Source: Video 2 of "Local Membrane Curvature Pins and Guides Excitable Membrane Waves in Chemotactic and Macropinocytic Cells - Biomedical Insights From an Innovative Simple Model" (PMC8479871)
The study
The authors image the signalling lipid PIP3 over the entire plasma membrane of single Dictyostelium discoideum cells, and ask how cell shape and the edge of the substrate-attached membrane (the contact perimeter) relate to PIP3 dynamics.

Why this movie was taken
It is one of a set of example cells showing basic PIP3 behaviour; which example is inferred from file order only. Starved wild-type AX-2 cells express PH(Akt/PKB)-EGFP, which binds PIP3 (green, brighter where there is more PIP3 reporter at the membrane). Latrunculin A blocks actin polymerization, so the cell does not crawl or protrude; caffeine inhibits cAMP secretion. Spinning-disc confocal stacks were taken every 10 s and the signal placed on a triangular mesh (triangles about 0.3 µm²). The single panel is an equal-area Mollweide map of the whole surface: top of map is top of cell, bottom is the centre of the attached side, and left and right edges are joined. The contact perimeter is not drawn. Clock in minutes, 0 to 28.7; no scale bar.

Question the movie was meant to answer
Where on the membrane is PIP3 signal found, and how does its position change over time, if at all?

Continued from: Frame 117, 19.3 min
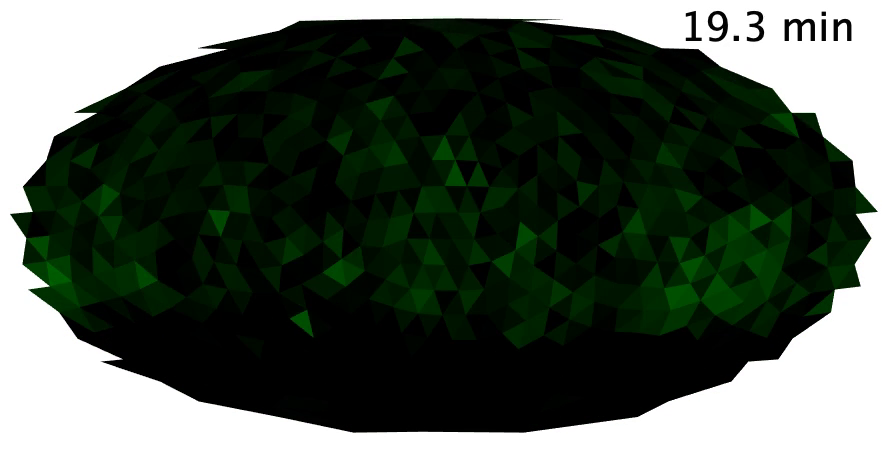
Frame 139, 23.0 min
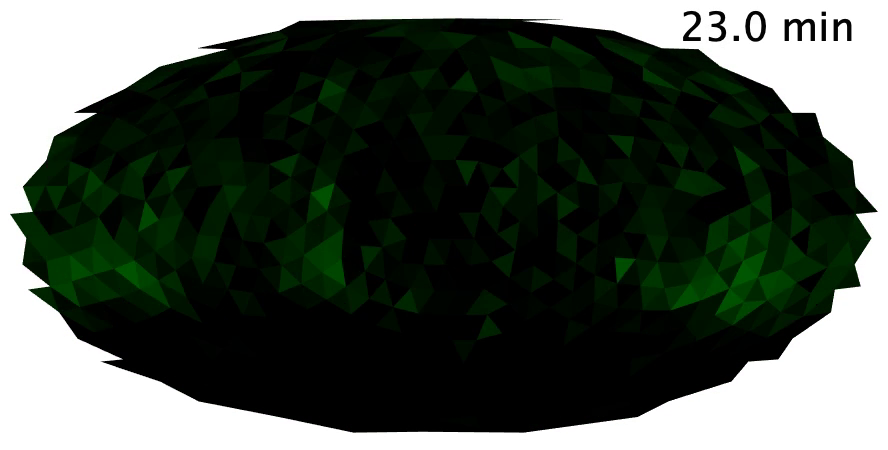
The cell has fired and extinguished a ninth PIP3 domain, nearly opposite the weak patch seen at 19.3 min, and is now back in a quiet phase. Faint reporter gathered on that flank by 20.0 min, sharpened into a narrow core spanning the equator by 20.5 min, and was intense and several times larger by 21.2 min. The domain first grew in place, so PI3K feedback probably recruited membrane on both sides. From 21.2 min its centre drifted to one side as it dimmed, and the last weak remnant at 21.7 min lay about a tenth of the circumference from the ignition site and lower on the flank. PTEN therefore probably returned from one side first, though neither enzyme is imaged, and the short-lived front failed. Its upper part tapered, while its border toward the attached centre stayed abrupt.

The weak lower-flank patch opposite persisted throughout without igniting, as it did through earlier quiet phases. It is better read as a standing patch than as a remnant of the eighth domain, and standing low PIP3 need not reach threshold. By 23.0 min weak patches lie along the lower flank on both sides of the joined map edges and near the ninth site, again favouring this belt, but none has clearly ignited.

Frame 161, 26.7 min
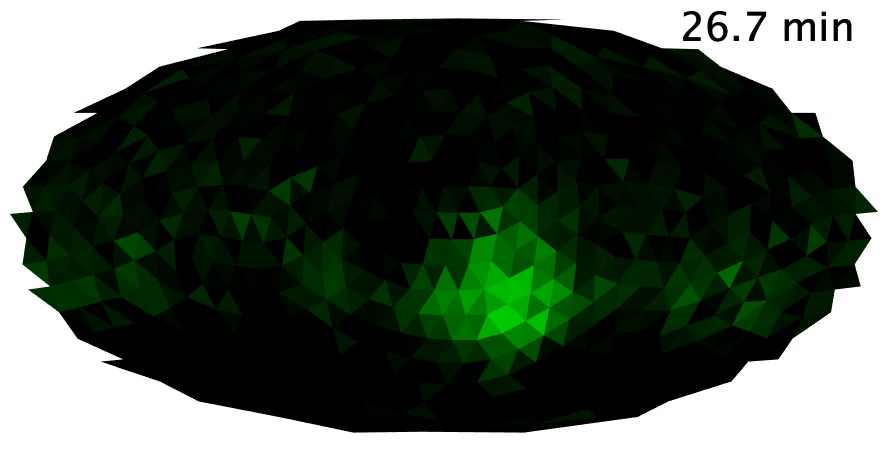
The cell has run a tenth PIP3 domain through a full cycle and ignited an eleventh on a nearly opposite flank. The tenth arose from one of the weak lower-flank patches at 23.0 min and was intense by 23.7 min. By 24.2 min it had climbed well above the equator, while its border toward the attached centre barely moved. Its lower membrane and one side then dimmed first, leaving a weaker upper remainder at 24.8 min, and by 25.5 min only weak patches survived. PTEN probably reclaimed the ignition side first, the reverse of the eighth domain, so longer PIP3 retention on the lower flank is not general.

After the pause, two comparable weak patches lay below the equator at 26.0 min. One was the standing patch, which stayed weak as in earlier quiet phases; the other, newly brightened, was intense by 26.7 min. Similar starting brightness therefore does not decide which site crosses threshold. No bridge linked the new domain to the tenth site, favouring local ignition. Both starts strengthen the lower-flank bias. The new domain's fading tip extends into usually bare membrane toward the attached centre, so that boundary is not absolute.

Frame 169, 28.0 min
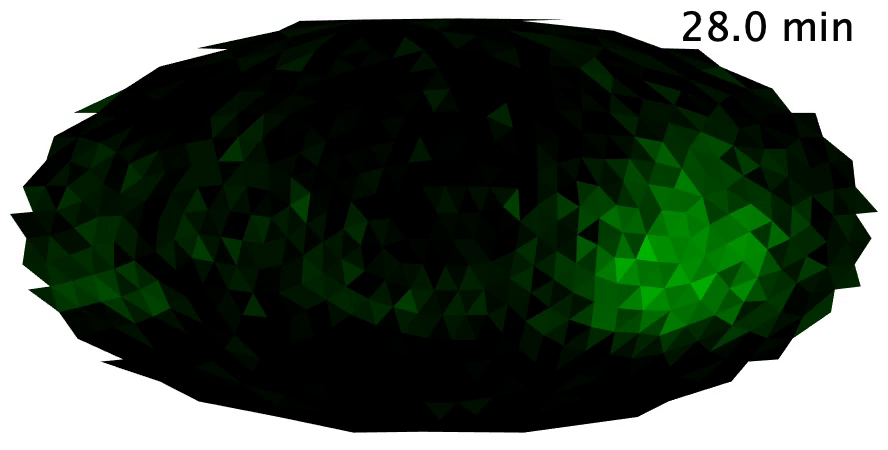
The cell has turned its eleventh PIP3 domain into a travelling wave after a brief growth phase. The domain brightened and widened to both sides until 27.2 min, then lost its upper part and dimmed by 27.3 to 27.5 min while its centre moved only slightly. At 27.7 min it was dimmest and broad, reaching from the fading old site onto the next flank without a gap. By 27.8 min it had rebrightened there, its centre about a seventh of the circumference on in 20 seconds, and the ignition site was nearly bare. By 28.0 min it had hardly moved further, but the lower part strengthened slightly.

The dimming looked like failure, yet strong PIP3 now covers membrane that held only weak reporter. PI3K feedback probably renewed itself at the leading side while PTEN reoccupied the rear. The continuous dim bridge at 27.7 min favours travel, but a separate ignition merging with a dying domain remains possible, since the shift was fast. Whole-cell rotation is unlikely, because a weak lower-flank patch elsewhere stayed in place.

The wave covers about as much membrane as at its peak but is roughly a third dimmer, and it spans the equator. The tip toward the attached centre has gone, so that incursion was brief.

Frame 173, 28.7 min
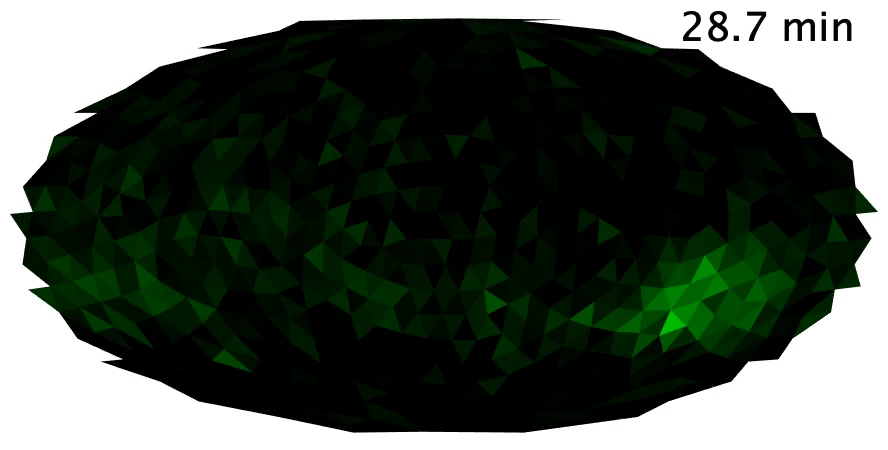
The cell is shutting down its eleventh PIP3 domain from the top down, so the wave stopped soon after its jump. The domain held its place and brightness at 28.2 min, dimmed above the equator by 28.3 min, and had lost nearly all of that part by 28.5 min. By 28.7 min only a smaller, moderately bright remnant is left on the lower flank, while the border toward the attached centre has barely moved. PTEN probably reclaims the upper membrane first while PI3K feedback lingers below, as in the first and eighth domains; the tenth did the reverse, so this is a tendency only. Faint reporter rises on other flanks, probably released probe.

The movie ends before this remnant clears or reignites. Over nearly 29 minutes, without actin polymerization, the cell has repeatedly ignited, sometimes moved, and extinguished PIP3 domains, mostly starting below the equator. That suggests guidance by the contact perimeter, but the undrawn edge leaves it unproven here.

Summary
This Dictyostelium cell repeatedly switches PIP3 on and off in local membrane domains, even though latrunculin A blocks actin polymerization. PH(Akt/PKB)-EGFP reports the PIP3. In other work on latrunculin-treated cells, PIP3 and PTEN exclude each other on the membrane (PMC6203803), and Ras is itself excitable and drives PIP3 waves that need PI3K and PTEN (PMC6432713); none of these proteins is imaged here.

I counted about eleven domains. The first was present at 0.0 min and gone by 0.5 min. Later ones ignited near 0.8, 5.3–6.0, 6.8–7.0, 10.7, 13.3, 13.8, 17.7, 20.5, 23.3 and 26.3–26.7 min. Most brightened steeply, each covered up to about a tenth to a sixth of the surface, lasted one to two minutes and collapsed, sometimes within 20–30 seconds; the third was slower and dimmer. The fifth and eighth stayed largely in place, and the ninth drifted only as it died. The second travelled around the flank at 1.5–2.7 min, the fourth crossed much of the same membrane in the opposite direction at 7.3–8.7 min, and the eleventh shifted rapidly near 27.7 min. Quiet intervals usually separated domains, but the sixth and seventh were both strong at 14.0 min. A shrinking eleventh domain remained at 28.7 min.

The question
The movie answers this partly. Strong PIP3 forms mainly on the flanks, usually starting below the equator and often spreading past it (0.0, 18.3, 28.2 min). The third domain, above the equator at 6.0 min, is a clear exception, and the ninth started near the equator. The attached centre is usually nearly bare, and the top usually weak. Position changes in two ways: domains vanish and re-form elsewhere without a visible bridge (0.5–1.0, 6.8–7.3, 25.5–26.7 min), and some travel around the flank, in either direction, with no fixed destination. The bias suggests a link to the contact perimeter, but that edge is undrawn, this is one cell, and signal may be harder to measure at both poles.

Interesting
First, several domains climb upward while their border toward the attached centre barely moves (18.0–18.3, 23.7–24.2 min). The attached membrane may be less excitable, or the perimeter may hinder spread. The asymmetry is fairly clear in this cell, its cause uncertain; the incursion at 26.7 min shows it is leaky. It is not general: in both companion cells from the same study, strong PIP3 repeatedly sweeps over the attached side. Test it by drawing the perimeter, imaging PTEN and PI3K or Ras activity with a membrane control dye, and varying adhesion.

Second, two weak patches on the lower flank, about a fifth of the circumference apart, stay in place through every quiet phase, so they are standing features rather than remnants of the last domain. Domains sometimes ignite at or beside them (0.8, 7.0, 23.3 min), but they stay weak through most cycles, and other domains start elsewhere. They may mark membrane held near threshold, for example by local curvature, or be a fixed effect of cell shape on the signal. Confidence is high that they stand still, low about why; a membrane control dye and locally triggered PI3K would separate these.

Third, domains usually alternate, yet two coexisted at 14.0 min. The rest of the membrane dims whenever a domain is large, which fits a limited pool of reporter; sites may also compete weakly for a shared activator. Confidence in competition is low, since independent cycles could look similar. Compare overlap with randomized timing, and vary reporter expression.

